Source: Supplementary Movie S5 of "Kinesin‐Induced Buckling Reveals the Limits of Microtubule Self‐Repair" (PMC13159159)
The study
The authors use purified proteins, without cells, to ask how microtubules respond to bending and to forces from kinesin motors, and whether lost tubulin is replaced by free tubulin from solution.

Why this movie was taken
It belongs to the buckling assay. Capped GDP microtubules (calf brain tubulin, magenta; seeds and caps more strongly labelled than the lattice) are held to the glass at their minus-end seeds by biotin-streptavidin. Surface-bound human kinesin-1-GFP pushes on the shafts when ATP is present. Microtubules were exposed to 5 µM green (ATTO-488) tubulin for 15 min at 37°C; free green tubulin was then washed out and imaging done in ATP buffer with 2 µM unlabelled tubulin. Green reports tubulin added from solution, in the lattice or at tips. Single confocal panel; yellow 'Incorp' is the authors' label for incorporation. Stated frame interval 0.6 s; printed clock 0 to 63 s. Scale bar 2 µm.

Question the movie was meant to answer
Where, and over what lengths, is green tubulin found along microtubules in this assay, and how do the filaments move?

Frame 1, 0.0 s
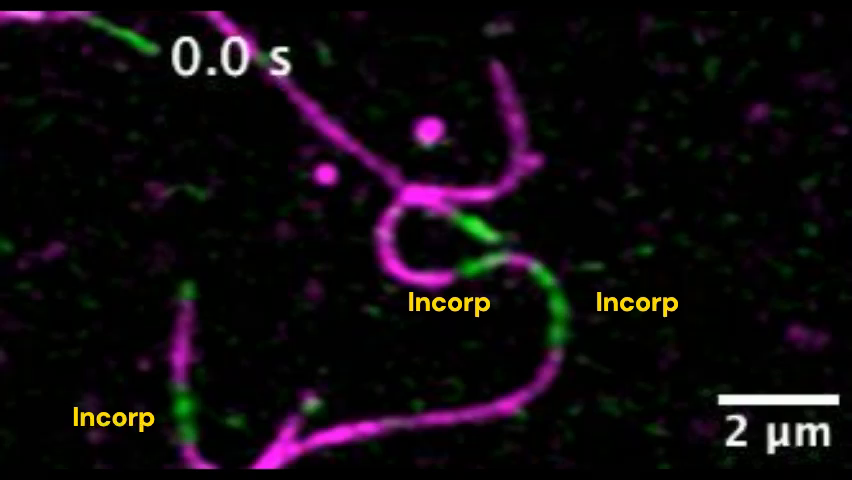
These are purified microtubules, hollow tubes of tubulin dimers, held by their minus-end seeds over a lawn of kinesin-1. Each glass-bound motor uses ATP to step toward the plus end, which drives the shaft in the opposite direction, toward its fixed seed, so the shaft should buckle. The experiment asks whether lattice stressed this way loses dimers and refills from solution. ATTO-488 tubulin marks additions made before filming; tubulin added now is unlabelled and invisible.

The filaments are already strongly bent: one shaft curls into a loop of roughly 0.7 µm radius and continues into a broad S-curve, consistent with motor loading, though a single frame cannot show movement. ATTO-488 tubulin occupies discrete stretches of about 0.8 to 1.5 µm at the "Incorp" sites, with original lattice on both sides. Original tubulin signal is weak there, suggesting that much of the wall was replaced rather than a few dimers. Breakage followed by regrowth and end-joining could leave a similar pattern, and crossing filaments make continuity near the loop uncertain. The unmarked segment ending beside the loop, and the labelled end of the lower-left filament, are more likely tip growth. Kinesin's GFP may contribute to the scattered background in the ATTO-488 channel.

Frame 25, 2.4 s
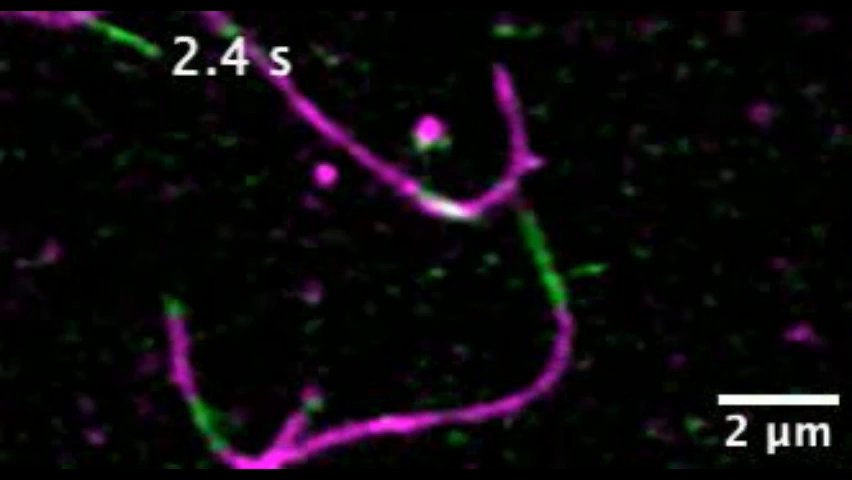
The tightly bent shaft loses its loop abruptly, as expected when motors let go and stored bending energy is released. The loop barely changes through 1.2 s; at 1.8 s the lattice at its lower side, including the first incorporation stretch, has largely faded, and by 2.4 s the loop is gone. The second ATTO-488 stretch stays joined to original lattice and swings nearly straight, so this newer wall still carries load. Roughly 3 µm of contour is unaccounted for; lift-off from the glass or breakage near the first stretch would both look like this. The ATTO-488 signal now lying on the upper filament is probably the neighbour's labelled tip.

The lower-left filament proves to be the rear of the same shaft: original lattice runs without a gap from it, through a bend at the edge of view, into the looped shaft, although a neighbouring arm also meets that bend. One microtubule therefore carries all three marked stretches. The rear one, about 1 µm long, lies about 7 µm behind the second, with a labelled tip about 1.6 µm farther back. This rear slides about 0.4 µm toward its bend, tip trailing, as expected if that tip is the plus end and kinesin drives the shaft minus-end first.

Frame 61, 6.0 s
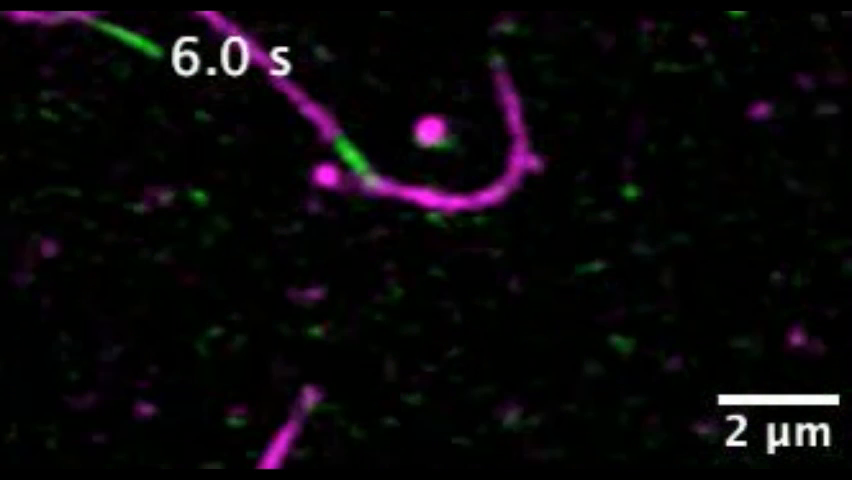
The front of the buckled shaft is lost in two steps, while kinesin keeps transporting its rear. By 3.0 s the shaft has bowed sideways; by 3.6 s its ATTO-488 stretch is almost gone, though the adjoining original lattice remains. About 4 to 5 µm of that lattice then leaves view by 4.2 s, at roughly 7 µm/s. Kinesin-1 stepping and typical disassembly in other assays are both slower (about 1 µm/s or less), so this is a sideways swing after motors let go, or recoil after breakage. A lift out of focus explains both steps without damage, but breakage is not excluded here.

The rear of the shaft, at lower left, keeps sliding and leaves view by 6.0 s, labelled tip trailing, at about 0.6 µm/s, as expected for kinesin. The curved front of the shaft stays put, so motors move the rear while the front is held.

On the upper pair, an ATTO-488 stretch travels about 1.8 µm at 0.5 µm/s behind original lattice. A second microtubule probably separates here from the held curve, making this stretch more likely its trailing plus-end tip than lattice incorporation.

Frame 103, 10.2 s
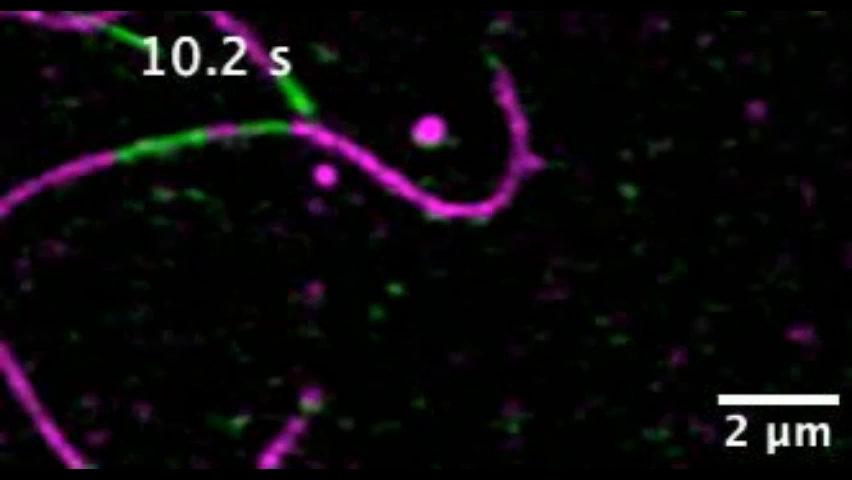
The front of the shaft settles back onto the kinesin lawn, and it was not broken. From 8.4 s lattice reappears from the end of the held curve outward, and by 9.6 s about 5 µm lies in focus, joined to the curve and carrying two ATTO-488 stretches of roughly 0.8 and 1.5 µm with about 0.5 µm of older tubulin between them. Their lengths, spacing and distance from the kink near the held end, about 4.8 µm along the contour, match those before the shaft disappeared. A second microtubule landing in line would have to share all of these, and growth is far too slow. The shaft therefore swung out of the focal plane between motor attachments.

Original lattice on both sides of each stretch argues for incorporation within the wall, since end-joining would require several breaks and rejoinings. At 10.2 s older lattice also appears at lower left where there was none at 9.6 s, probably the rear of this shaft curving back from beyond the view.

The neighbouring ATTO-488 stretch keeps sliding away, about 1.5 µm at 0.35 µm/s, and now ends freely beside the shaft, supporting a trailing plus-end tip.

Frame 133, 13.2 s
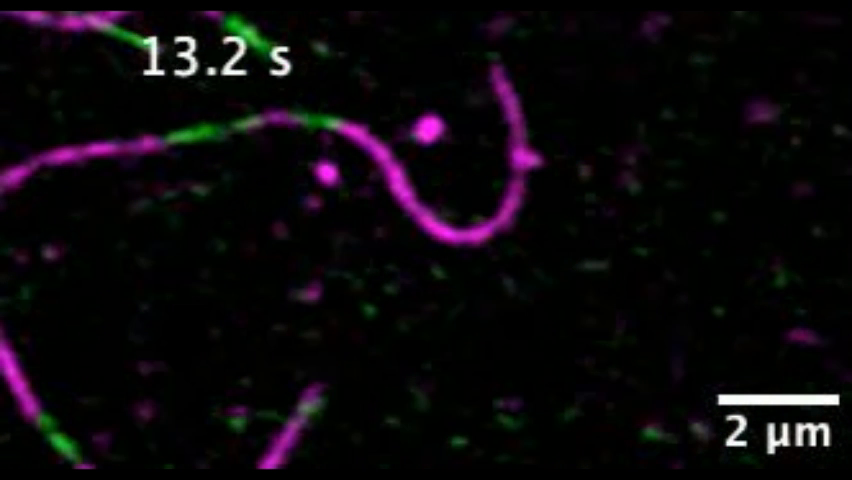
Kinesin is now visibly buckling the shaft. Both ATTO-488 stretches advance about 0.8 µm toward the bend, at roughly 0.25 to 0.3 µm/s, while the far end and the kink near it stay put. The extra length feeds into the bend, deepening it by about 0.5 µm. The shaft is therefore held at or near the kink. Seeds should carry more original label, yet the arm beyond the kink is dimmer than the lattice behind it, so the biotin-held seed is not identified. Transport is slower than typical unloaded kinesin-1, plausibly because of bending load or a pinning point.

The two stretches keep their lengths and the roughly 0.5 µm of older tubulin between them as they travel, which supports tubulin fixed in one continuous wall. They lie beside the sharpest curvature rather than in it, so present bending does not mark where they formed.

The neighbouring labelled tip detaches visually and slides away at about 0.4 µm/s. At lower left, an ATTO-488 stretch enters behind original lattice, with a little original signal following it. The unseen curve leaves room for about 7 µm of lattice between it and the longer stretch, so this is probably the rear incorporation site of the same shaft.

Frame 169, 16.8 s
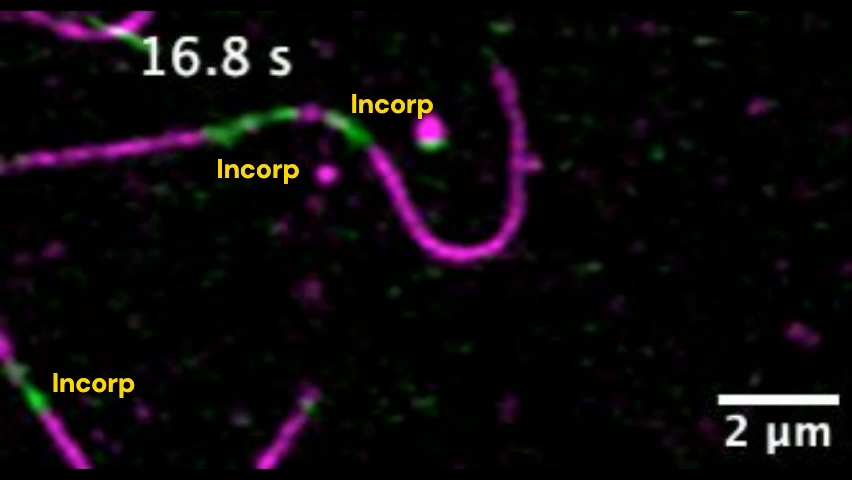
Kinesin keeps feeding the held shaft into its buckle, but more slowly. Both ATTO-488 stretches advance about 0.6 to 0.7 µm, at roughly 0.15 to 0.2 µm/s, and the bend deepens by about 0.3 µm while the far end and kink stay put. Motors may be slowing as the bend pushes back, though fewer attached motors would do the same. The trailing lattice is drawn straighter, suggesting that motors nearer the buckle pull it along.

The leading stretch now passes over the curved shoulder without a visible break or sharp kink at its borders. The new wall therefore bends and transmits force with the old lattice, at least at this resolution.

At lower left, at least 1 µm of original tubulin now follows the roughly 1 µm ATTO-488 stretch. That excludes a simple trailing tip and favours incorporation, although end-joining after breakage remains possible. If this is the rear of the held shaft, as its spacing suggests, its roughly 0.3 µm/s means motors there outrun the front, and the excess length probably collects in the curve beyond the view.

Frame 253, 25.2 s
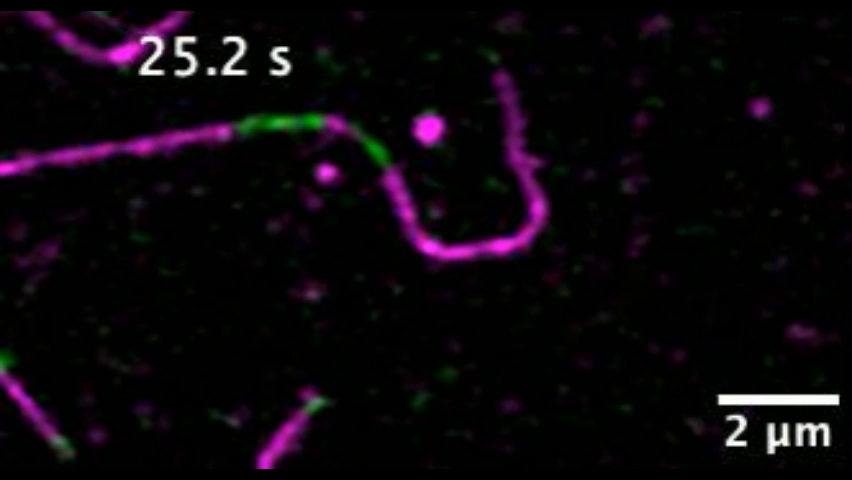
Kinesin keeps feeding the held shaft toward its pinned end, but the transport is slowing further: both ATTO-488 stretches advance about 0.5 µm at roughly 0.06 µm/s. The added length now reshapes the buckle instead of deepening it. The rounded bend flattens into a base with two tighter corners, and the shaft bulges about 0.3 µm outward just before the kink, which stays put. This points to the kink itself as an attachment, with motors probably holding the base straight and concentrating curvature at the corners. Simulations of pinned filaments show motors near the pinning point acting as a temporary clamp (PMC12056559). Original lattice stays continuous there; any repair now would use unlabelled tubulin and be invisible.

At lower left, the rear incorporation stretch slides on toward the unseen curve and passes out of view, and from 21.0 s a short ATTO-488 tip enters about 1.7 µm behind it. This order, stretch, older lattice, labelled tip, is the one the rear of the shaft showed at the start. Rear and front then slow together, as expected of one continuous microtubule with its plus end trailing.

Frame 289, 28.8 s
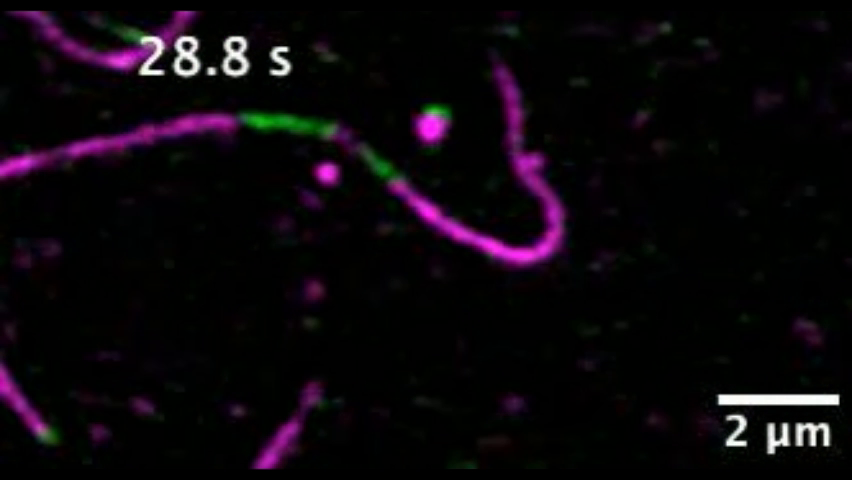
The buckle lets go at one corner, probably because kinesins pinning its base detach and allow the stored bending energy to relax. Until 28.2 s the base stays straight between its two corners; by 28.8 s the corner nearer the incorporation stretches is gone, and original lattice runs diagonally into one tight bend of about 0.5 µm radius. Lattice length between the stretches and the kink barely changes, favouring elastic relaxation over breakage or fresh feeding. The kink still holds, supporting it as an attachment.

Before this release, both ATTO-488 stretches creep forward by only about 0.2 to 0.3 µm, while the trailing lattice arches sideways by about 0.15 to 0.2 µm. Motors farther back therefore probably push against a blocked front, which weakens my earlier idea that motors near the buckle do most of the pulling. The stretches stay joined to older lattice through the jump, so the incorporated wall survives this sudden change of shape.

The rear of the shaft, at lower left, creeps forward about 0.3 to 0.4 µm with its labelled tip trailing, so motors along the rear are still feeding it.

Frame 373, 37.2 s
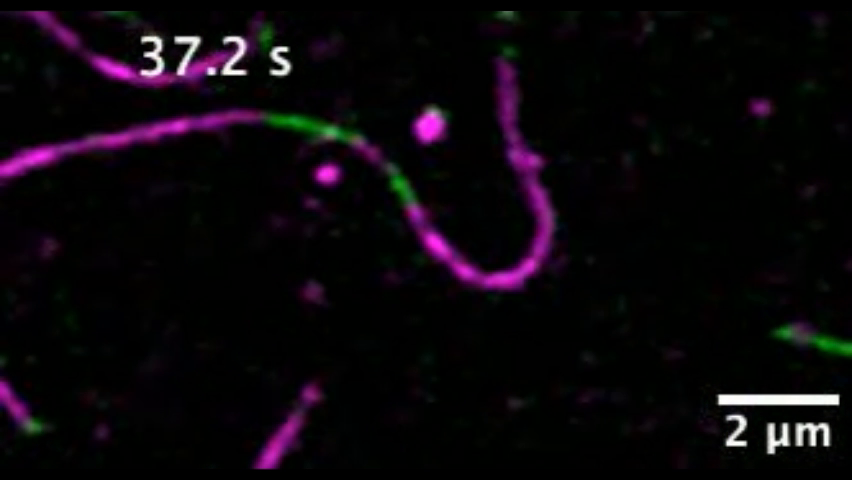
Kinesin slowly loads the held buckle again, and then the buckle gives way. Through 35.4 s both ATTO-488 stretches creep forward about 0.3 to 0.4 µm, at roughly 0.05 µm/s, while the shaft keeps its diagonal arm and tight bend. Between 36.0 and 37.2 s the bend opens into a rounder U, about 0.3 µm deeper and 0.3 µm narrower. Contour between the stretches and the kink stays nearly constant, so motors along the arm or bend probably detached, letting curvature spread. The shorter stretch turns steeply with this change yet remains joined to older lattice.

Faint ATTO-488 signal recurs just beyond the shaft's far end, weaker than in the first 12 s. The shaft may continue there, dimly or out of focus, or carry a labelled tip, so the visible end need not be the seed.

A microtubule with at least 1 µm of ATTO-488 tubulin enters, labelled end leading, at about 0.3 µm/s. If kinesin drives it, that end is the minus end, so a labelled tip alone does not identify a plus end. The trailing tip of the held shaft, at lower left, creeps forward about 0.3 µm, at the same slow pace as the front.

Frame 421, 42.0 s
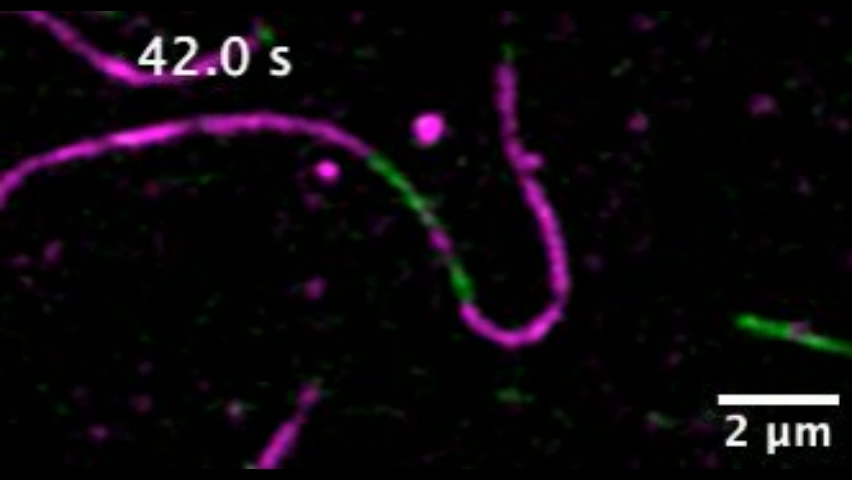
Kinesin breaks the near-stall and drives the held shaft quickly into its buckle. Both ATTO-488 stretches barely move until 39.0 s, then reach about 1.9 µm of advance by 42.0 s, peaking near 0.8 µm/s around 39 to 40 s, as expected for lightly loaded kinesin-1. Opening of the bend probably lowered the resistance. The hairpin deepens by about 1 µm, accounting for the added length in two arms, while contour from the leading stretch to the kink stays near 4.7 µm. The kink therefore still holds.

The shorter stretch looks jogged at 39.6 s but is continuous by 40.2 s, so fast motion during scanning is likelier than fracture. Its leading border now meets the hairpin at a corner; softer lattice or a motor attachment could explain this.

The rear of the shaft joins the burst: its labelled tip, at lower left, slides forward and out of view by about 41 s after creeping for some 18 s. Front and rear speeding up together supports one continuous microtubule. The entering microtubule advances about 0.65 µm, exposing roughly 2 µm of ATTO-488 tubulin; its faint original-tubulin patch stays put, so it probably lies on the glass.

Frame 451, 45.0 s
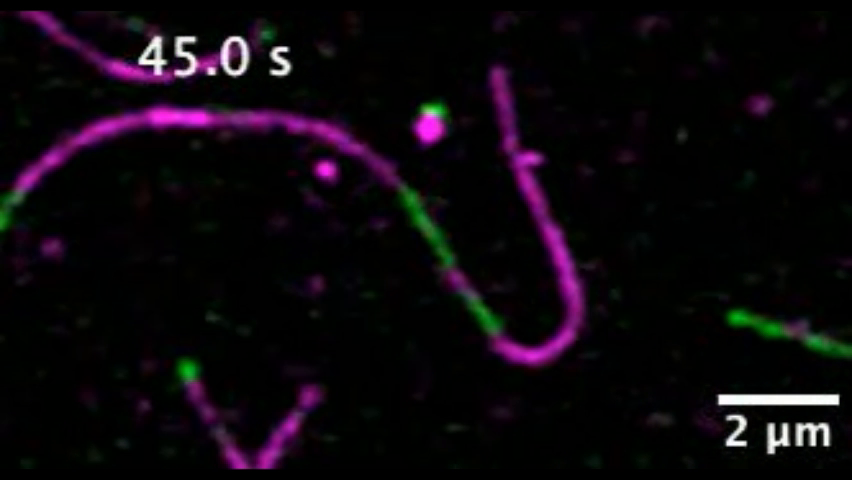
Kinesin keeps feeding the held shaft into its hairpin, but more slowly after the burst. Both ATTO-488 stretches advance about 0.75 µm, near 0.25 µm/s, and the bend moves outward and deepens by about 0.3 µm. The kink still holds, with about 4.7 µm of contour between it and the leading stretch. The arm carrying both stretches straightens, and the corner at the leading border softens as that border moves. This weakens my suggestion of a motor fixed there, and the new wall still carries load.

About 7 µm behind, more ATTO-488 tubulin enters from 43.8 s, joined to original lattice. Its distance along the shaft matches the rear incorporation stretch, so that stretch has probably rounded the unseen curve; its far side is still out of view.

At lower left, a different microtubule emerges with its short ATTO-488 tip leading at about 0.7 to 0.8 µm/s, a normal kinesin speed. If motors drive it, this is a free, labelled minus end. The neighbouring arm's end stays put; whether the arms join is unclear. The right-hand microtubule nearly stalls.

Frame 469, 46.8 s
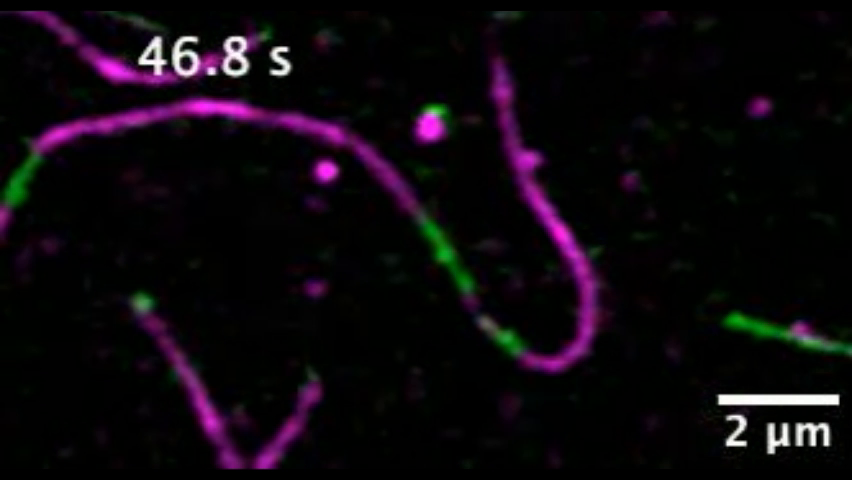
Kinesin keeps driving the held shaft into its hairpin, and its third incorporation site comes fully into view. The ATTO-488 stretch entering behind is about 1 µm long, and by 46.8 s original tubulin follows it, as it did behind the rear stretch at lower left. This fits the same lattice site rather than a trailing plus-end tip, though end-joining after breakage remains possible. It travels with the two leading stretches, which advance about 0.5 µm at 0.3 µm/s; the roughly 7 µm of older lattice between them keeps its length.

Between 46.2 and 46.8 s the trailing arch flattens and a sharp corner forms at the new stretch's leading border. Curvature may concentrate there because the junction is softer, or motors may be pulling the two sides in different directions; the wall shows no gap. The kink still holds while the hairpin bulges slightly outward.

The new lower-left microtubule slides about 1.3 µm, labelled tip leading, at 0.7 µm/s; its neighbouring arm and the right-hand microtubule barely move.

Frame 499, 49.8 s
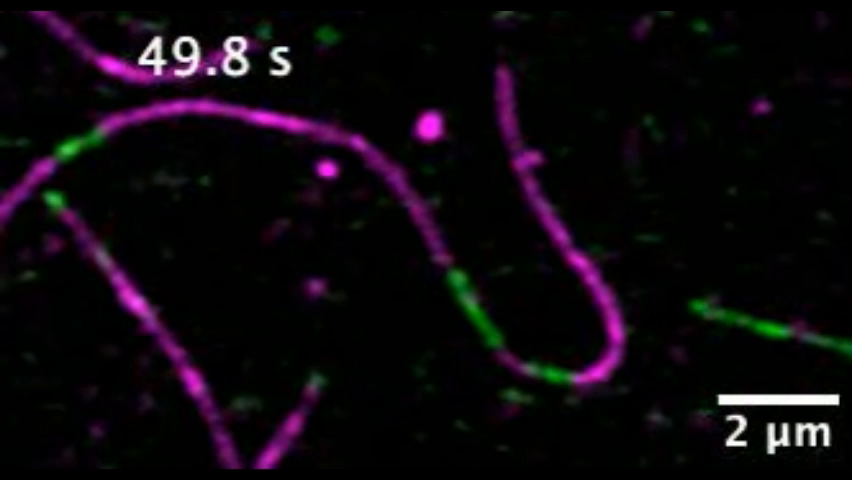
Kinesin keeps driving the whole visible shaft into its held hairpin. All three ATTO-488 stretches advance about 1 µm; the rear one covers about 0.4 µm in the first 0.6 s, then slows to about 0.25 µm/s. The hairpin shifts outward by nearly 0.5 µm, while contour from leading stretch to kink stays near 4.5 µm, so the kink still holds.

At least 1.2 µm of original tubulin now follows the rear stretch, strengthening lattice incorporation. The sharp corner at its leading border rounds out within 0.6 s, so I now favour a brief uneven motor pull over a soft junction. The shortest stretch enters the hairpin base fairly straight, with a tighter turn in the older lattice behind it, so new wall is not obviously softer.

The lower-left microtubule slides about 2.2 µm at 0.75 µm/s; its labelled tip deflects around 48.6 s, then realigns, probably as a free end finding new motors. The right-hand microtubule resumes after about 48.6 s, advancing roughly 0.5 µm.

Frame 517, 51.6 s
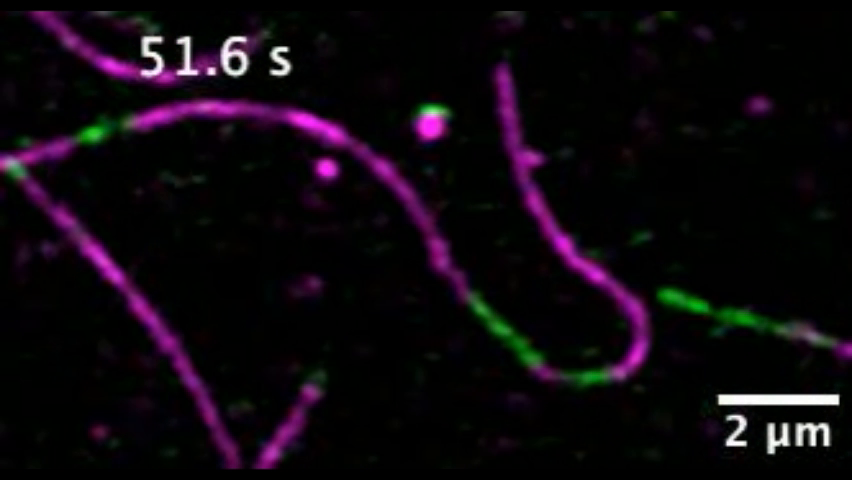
Kinesin keeps pushing the shaft into its held hairpin, and the push now distorts the hairpin's return arm. The two leading ATTO-488 stretches advance about 0.6 to 0.7 µm, and the bend moves outward by about 0.4 µm. Contour to the kink stays near 4.5 µm, so the kink still holds. The return arm turns from a gentle curve into an S, probably because motors hold its middle while the base is pushed outward. The shorter stretch now forms much of the base, joined to older lattice on both sides.

The lower-left microtubule's labelled tip reaches the shaft's trailing lattice by about 50.4 s and then stays against it. That lattice swings about 0.8 µm ahead as the tip slows to roughly 0.45 µm/s, suggesting that one filament pushes the other, although motors straightening the shaft could coincide.

The right-hand microtubule advances about 0.6 µm, and original lattice begins to appear behind its nearly 3 µm ATTO-488 segment. This fits labelled growth at a leading minus end.

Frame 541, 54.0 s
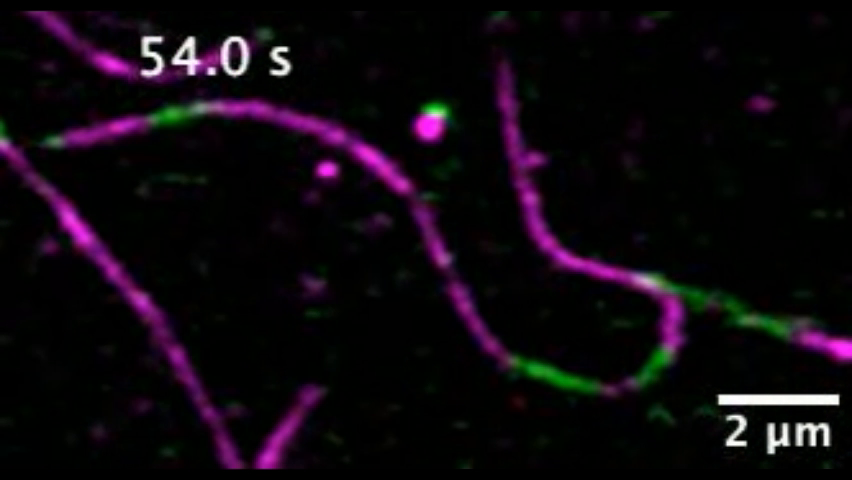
Kinesin speeds up the held shaft, and its trailing end comes back into view as it slides clear of the lower-left microtubule. All three ATTO-488 stretches advance about 1.3 to 1.5 µm, near 0.6 µm/s. By 54.0 s nearly 2 µm of original tubulin follows the rear stretch and ends in a short, faint ATTO-488 tip. Tip, older lattice and rear stretch follow the same order and similar spacing as the rear of the shaft at the start. This is therefore probably the same free plus end with a little growth, separate from three internal incorporation sites; the shaft appears to have come through lift-off and buckling without losing a visible piece.

The kink holds, with about 4.7 µm of contour to the leading stretch, so the added length pushes the bend outward and deepens the S. The right-hand microtubule's labelled tip stops advancing by 52.8 s and soon meets the return arm, where a tight corner forms by 54.0 s. The crossing filament may obstruct the arm, or motors may hold it there. Older lattice takes this corner while the shorter stretch curves gently, so sharp bending still does not coincide with incorporation.

